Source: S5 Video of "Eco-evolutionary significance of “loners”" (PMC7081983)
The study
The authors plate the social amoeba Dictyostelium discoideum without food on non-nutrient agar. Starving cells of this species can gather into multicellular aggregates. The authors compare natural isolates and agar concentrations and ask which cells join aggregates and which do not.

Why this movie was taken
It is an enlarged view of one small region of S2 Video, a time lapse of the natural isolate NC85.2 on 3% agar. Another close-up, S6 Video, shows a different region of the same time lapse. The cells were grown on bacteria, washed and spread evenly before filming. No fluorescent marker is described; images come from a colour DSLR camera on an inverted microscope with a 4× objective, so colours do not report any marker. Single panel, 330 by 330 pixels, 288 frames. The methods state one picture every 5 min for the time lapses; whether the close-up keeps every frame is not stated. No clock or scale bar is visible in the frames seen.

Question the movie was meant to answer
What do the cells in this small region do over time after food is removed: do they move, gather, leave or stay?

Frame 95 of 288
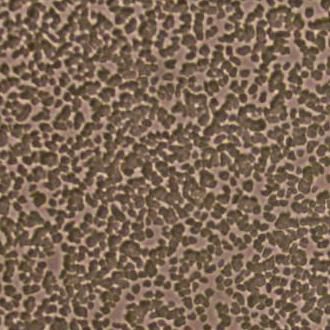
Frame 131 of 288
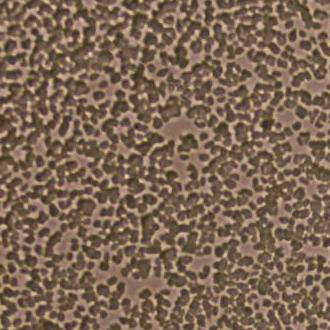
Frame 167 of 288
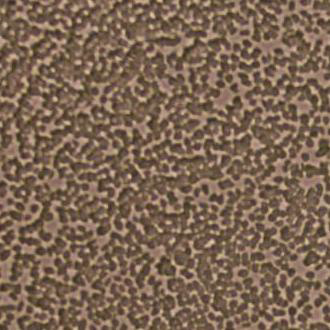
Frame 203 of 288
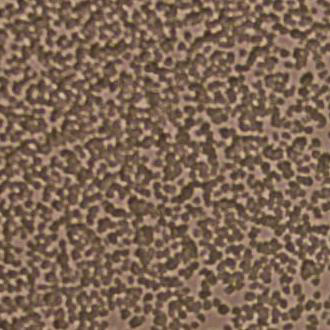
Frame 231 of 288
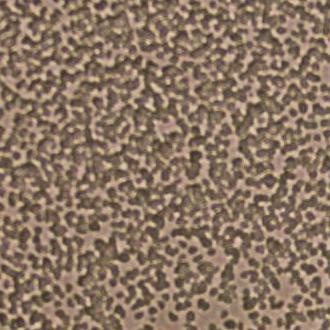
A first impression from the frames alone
Hours of patch-wide synchronous movement pulses that never become streams. Seen (frame-to-frame comparison in the notes): movement rises and falls together across the patch every 3-4 frames, then the rhythm fades, yet no files converge and cover stays even. Known: cAMP relay makes Dictyostelium cells move periodically and normally leads to directed streaming. Inference: these cells sense a periodic signal but do not turn it into net displacement. Possible causes are weak or conflicting gradients between centres, poor polarity, or weak adhesion. Sampling at 5 min could alias a faster (about 6 min) rhythm into the apparent 15-20 min one. cAMP is not visible here.

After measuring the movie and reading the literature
Amoebae stop and start together, without gathering
In one patch lying between aggregation centres, starving amoebae sped up and slowed down together for about three hours with no detectable net drift, while in a second patch of the same dish, near a centre, cells also pulsed together but drifted towards that centre and then streamed.

Starving Dictyostelium cells relay pulses of cAMP and usually step towards the source. The question was whether cells in S5, a patch that ended with many loners, pulse together for hours yet never gather. Three limits come first: cAMP was not imaged, frames are 5 min apart, and no cell was followed to its fate.

The collective stop-start is real. In frames 144-183, 29 of 40 intervals have at least 20 of 25 blocks deviating the same way; before and after, 0 of 40 do. Brightness and focus are stable. In the parent movie synchrony fades from 0.35 below 200 um to 0.03 beyond 1 mm, unlike a camera fault.

The stated rhythm is not established. Random numbers also peak every three frames. Over the full window most tests of regularity give p=0.05-0.11; only the two-frame anticorrelation is clear (p=0.003). Periods near 7 min and near 16 min look alike at this sampling, while 6 min would appear as nearly six frames.

Pulsing is not special to the patch that fails to stream. S6, half a millimetre away, has 19 of 40 synchronous intervals and none outside the window. What differs is direction: S6 drifts towards its later centre in 33 of 40 intervals, S5 in that image direction in 17, and S5 shows no bias to any of its four nearest centres. The measure would catch a drift of about 0.9 um per frame, but misses half that, or a quarter of the patch moving. S5 lies 0.42-0.66 mm from those centres and S6 about 0.24 mm from one. One patch of each kind was counted.

Relayed waves, balanced or too infrequent at a territory border, are the best explanation (about 70%, inferred). Evidence against a firm wave reading: the travelling phase pattern passes a strict test in frames 144-180 but not in 144-163 or 163-183, and few single blocks are coherent with S5.

The source paper labels S5 as high-loner, and its S1 Fig, made from S2, shows more loners at 0.5 mm than at 0.2 mm from centres. I saw no mention of the pulses in the parts read. The nearest opened paper, PMC10027319, found that infrequent waves give a step at each front then random motion, with lasting migration only below a 4.5 min period. The movie fits that.

What remains new is small: one future loner-rich patch joins the collective stop-start for hours without mean drift. Cover was even during the pulses but fell from 0.62 to 0.50 later, so pulsing cells and final loners may differ. All three movies are one dish; S1, S3 and S4 give no clear repeat.

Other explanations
1. Camera, focus or compression artefact (about 5%). For: many blocks change together; the M4V files have a two-frame alternation and 30-frame jumps. Against: S5 and S6, in the same frames, correlate only 0.26 at lag 0; synchrony decays with distance; brightness and focus stable.
2. Shared but irregular pauses, from an unidentified signal or from cAMP without a fixed period (about 20%). For: spacing is near chance. Against: lag-2 anticorrelation p=0.003.
3. Intrinsic polarity or adhesion defect in S5 cells (about 5%). For: no drift or streams during the window. Against: same strain and dish as S6; some cells are lost later. Not testable without tracking.
4. Crowding alone (below 5%). Against: cover equally high at frames 61-130 without synchrony.

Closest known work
NEAREST, opened: PMC10027319 (eLife 2023), cAMP reporter and single-cell tracking. Same: cells move towards the source at each wave front then randomly, so infrequent waves give no lasting direction; collective migration needs a period below 4.5 min. Differs: in the parts read, no natural isolate on 3% agar, no loner-rich border patch. Left as new: one future loner-rich patch joins the collective stop-start for hours without mean drift.
PMC5396852 (opened): collective order arises at streaming; no loner patch in passages read.
PMC6478855, PMC3547869, PMC10865387 (abstracts only): periodic movement and optical density waves; synchronous periodic shape changes; waves at about 6 min.
PMC7081983 (source, opened): border loners, without pulses in the parts read. The searches were limited to open-access titles and abstracts.

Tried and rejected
Camera, focus and jitter. Optical-density bands in S2: none seen, but compression noise dominates and there was no positive control, so uninformative. Single-block S2-S5 coherence: only 7% of blocks above the 95% null, near chance, which goes against a strong field-wide wave reading. Plane-wave direction inside S5: barely above zero gradient (R 0.988 vs 0.980). Shuffled-block null for plane waves: too lenient, replaced. S5-versus-S2 agreement at the same place is only moderate (0.45 in the window; 0.69 in the control), so S2 is a noisy proxy. S6 drift in 144-164 alone is weaker: 15 of 20 intervals, S6-S5 difference t=2.5, against 18 of 20 and t=4.0 in 164-183; S6 per-axis asymmetry t=-1.6 and 2.2; upper right quadrant of S6 shows none. Late far-range synchrony in S1, S3 and S4 is attributed to compression alternation.

